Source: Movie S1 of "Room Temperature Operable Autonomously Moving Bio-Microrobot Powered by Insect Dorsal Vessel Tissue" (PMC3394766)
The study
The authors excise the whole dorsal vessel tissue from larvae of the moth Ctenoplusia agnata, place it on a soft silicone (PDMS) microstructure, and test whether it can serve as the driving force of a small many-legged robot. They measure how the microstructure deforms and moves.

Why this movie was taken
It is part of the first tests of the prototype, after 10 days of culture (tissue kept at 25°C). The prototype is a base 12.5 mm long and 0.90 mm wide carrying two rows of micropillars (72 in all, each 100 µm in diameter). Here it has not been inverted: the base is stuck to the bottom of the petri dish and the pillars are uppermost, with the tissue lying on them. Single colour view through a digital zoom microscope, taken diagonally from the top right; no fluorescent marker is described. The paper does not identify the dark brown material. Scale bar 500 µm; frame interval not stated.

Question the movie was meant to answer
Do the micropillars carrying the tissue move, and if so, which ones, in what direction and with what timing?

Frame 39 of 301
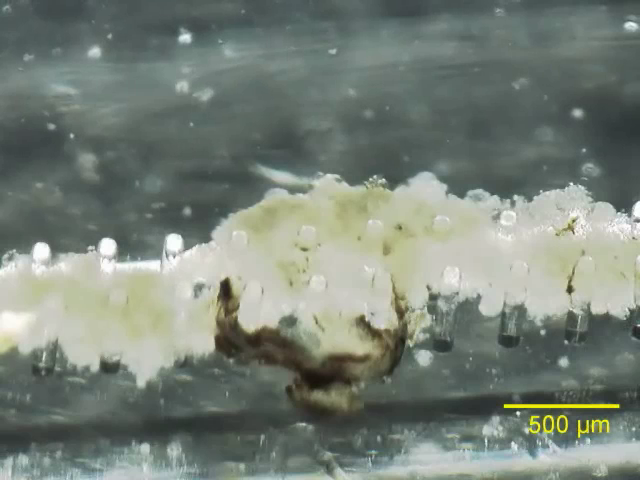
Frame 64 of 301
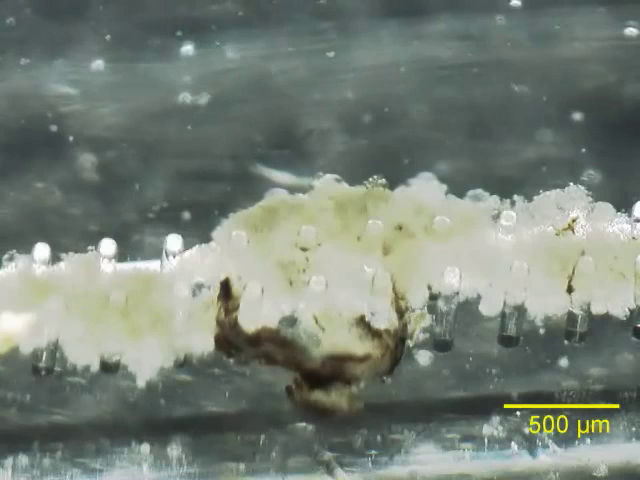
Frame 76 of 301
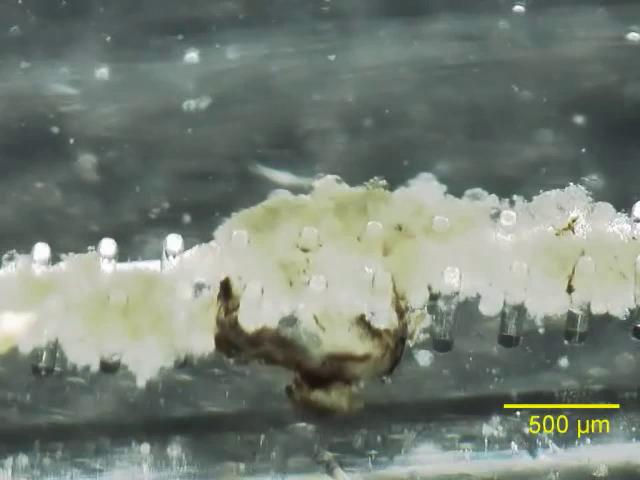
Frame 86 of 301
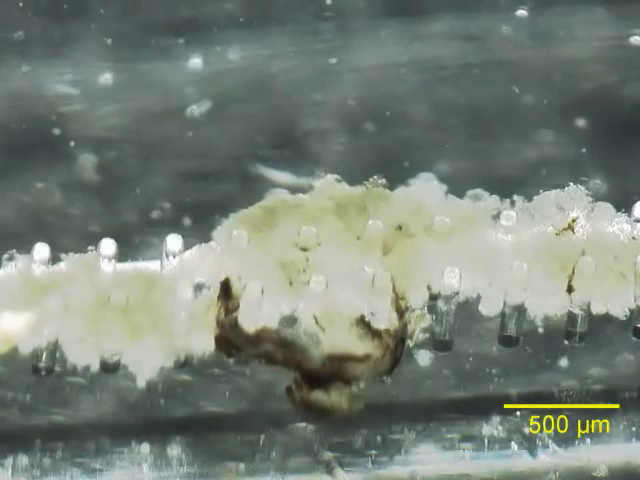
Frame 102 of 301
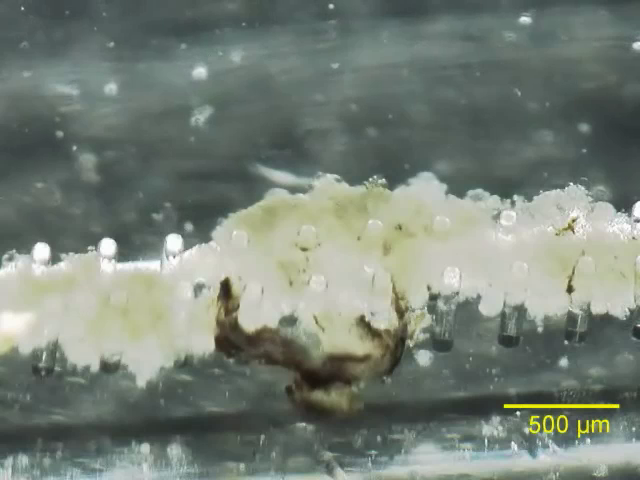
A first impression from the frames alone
One excised vessel runs two unsynchronised beats whose lag slips through a whole cycle without locking. Seen, from frame-by-frame tracking in the notes: the thick region starts strokes near frames 7, 40, 73, 106, 138, 171, 203, 241 and 274 (about every 33 frames). The thinner tissue starts near 25, 62, 104, 144, 183, 224 and 267 (about every 40). The second site slips 4 to 9 frames per beat relative to the main site and passes through coincidence near 104-106 without capture. Established: an intact dorsal vessel usually conducts a wave along its length. Inference: the stretches are electrically separate and each has its own pacemaker. Their pulls also fail to entrain each other mechanically, although they share tissue and a soft base.

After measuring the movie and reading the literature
One insect heart beating at two unsynchronised rates
In one movie of one excised caterpillar heart, two stretches beat at different steady rates and drift past each other without locking; the source paper already reports and plots this, although its figure appears to have the two curves attached to the wrong pillars.

Untested first: nothing here measures voltage or calcium, nothing was paced, and the clip contains one coincidence. Separate pacemakers and failed conduction are therefore inference from movement in one vessel.

What is seen is clear. An excised moth dorsal vessel laid slack on soft pillars does not behave as one heart. The thick central stretch beats nine times, every 33.5 frames; the thin stretch to its left beats seven times, every 40.3 frames. All sixteen strokes listed by the first reader are there, within a few frames. Period maps place the border near the left end of the brown material. A tracking-free intensity measure recovers both periods, while background and brown strip show neither. The video jumps every 24 frames, but neither rhythm follows that.

The delay drifts through about 1.2 cycles. The stretches coincide once, near frames 105-145, without a visible change of interval. Both sites have their longest interval later, between frames 184 and 244, so some shared modulation is not excluded. The reader's claim that the pulls fail to entrain each other must shrink to: not entrained over one coincidence.

None of three other movies repeats it. Five of seven tissue sites in Movie S3 share one rhythm, the other two being too weak to judge; S4 shows only the base; S2 shows two cycles of a single pattern.

The finding is not new. The source paper calls Movie S1 an unsynchronised example, circles the groups, plots ten seconds of both and tests the interval difference. Fly hearts with conduction block are also described as beating differently front and back.

Two by-products remain. First, Figure 1 appears mislabelled: all seven peaks of curve 'A' match the left pillar and all nine of curve 'B' the thick region, the reverse of the arrows. The stroke size I measure on the left is smaller than published, which I cannot explain.

Second, there may be a third rhythm, at slightly under even odds. The far-left pillar tip twitches by well under a pixel at eight of ten predicted times, 29.7 frames apart, more regularly than shuffled data (p = 0.003), but the first two predicted twitches are missing and the neighbouring tissue alone is not significant. Four of four small bumps in the authors' own curve match these times within two frames, which 0.8% of phase shifts achieve. The bumps were picked afterwards and by eye, and the source lies at or beyond the image edge. If real, it would extend a reported fact from two stretches to three.

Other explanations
1. One pacemaker with intermittent block (Wenckebach-type). About 10%. For: nine against seven beats. Against: no doubled left interval in 6 of 6 (37-44), and the lag drifts through zero.
2. Weakly coupled oscillators outside their locking range (a refinement of the main explanation, about 25%). For: 38- and 44-frame intervals. Against: the same phase 0.66 goes with thick intervals of 32 and 38. One slip cannot decide.
3. Passive pulling of one site by the other. Under 5%: different periods, no clear cross-pull (few events).
4. Compression artefact. Under 2%: period 24 absent, and the authors' own curves give the same times within about 2 frames.
5. Non-cardiac muscle as one source. About 10%; anatomy unresolved, untested.

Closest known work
PMC3394766 (opened; nearest, the source): same movie, same two unsynchronised rates. Left over: the exchanged labels, the explicit lag drift and a possible third rhythm. PMC10130661 (opened, passages): review; fly hearts with conduction block whose anterior and posterior parts beat differently, and asynchronous heartbeat with stj dysregulation; same kind of desynchrony, but from diet or genes in flies, not a slack cultured moth vessel. PMC5459509 (opened, passages): fly hERG/KCNQ hearts; only reference-list hits for my words, so not informative. PMC4728315 and PMC2944847: openings only; not opened.

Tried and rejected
Template matching for weak sites: too coarse (1/3 px). Brown strip as a beating site: no rhythm. Phase-dependent interval change: no consistent pattern, too few beats. 24-frame keyframe cycle as cause: rejected. Triggered cross-pull test: no clear pull, but mixed by relaxations. Spectra for Movie S2: uninformative with two cycles, traces read directly. Right-end sites in S3: too weak to use.

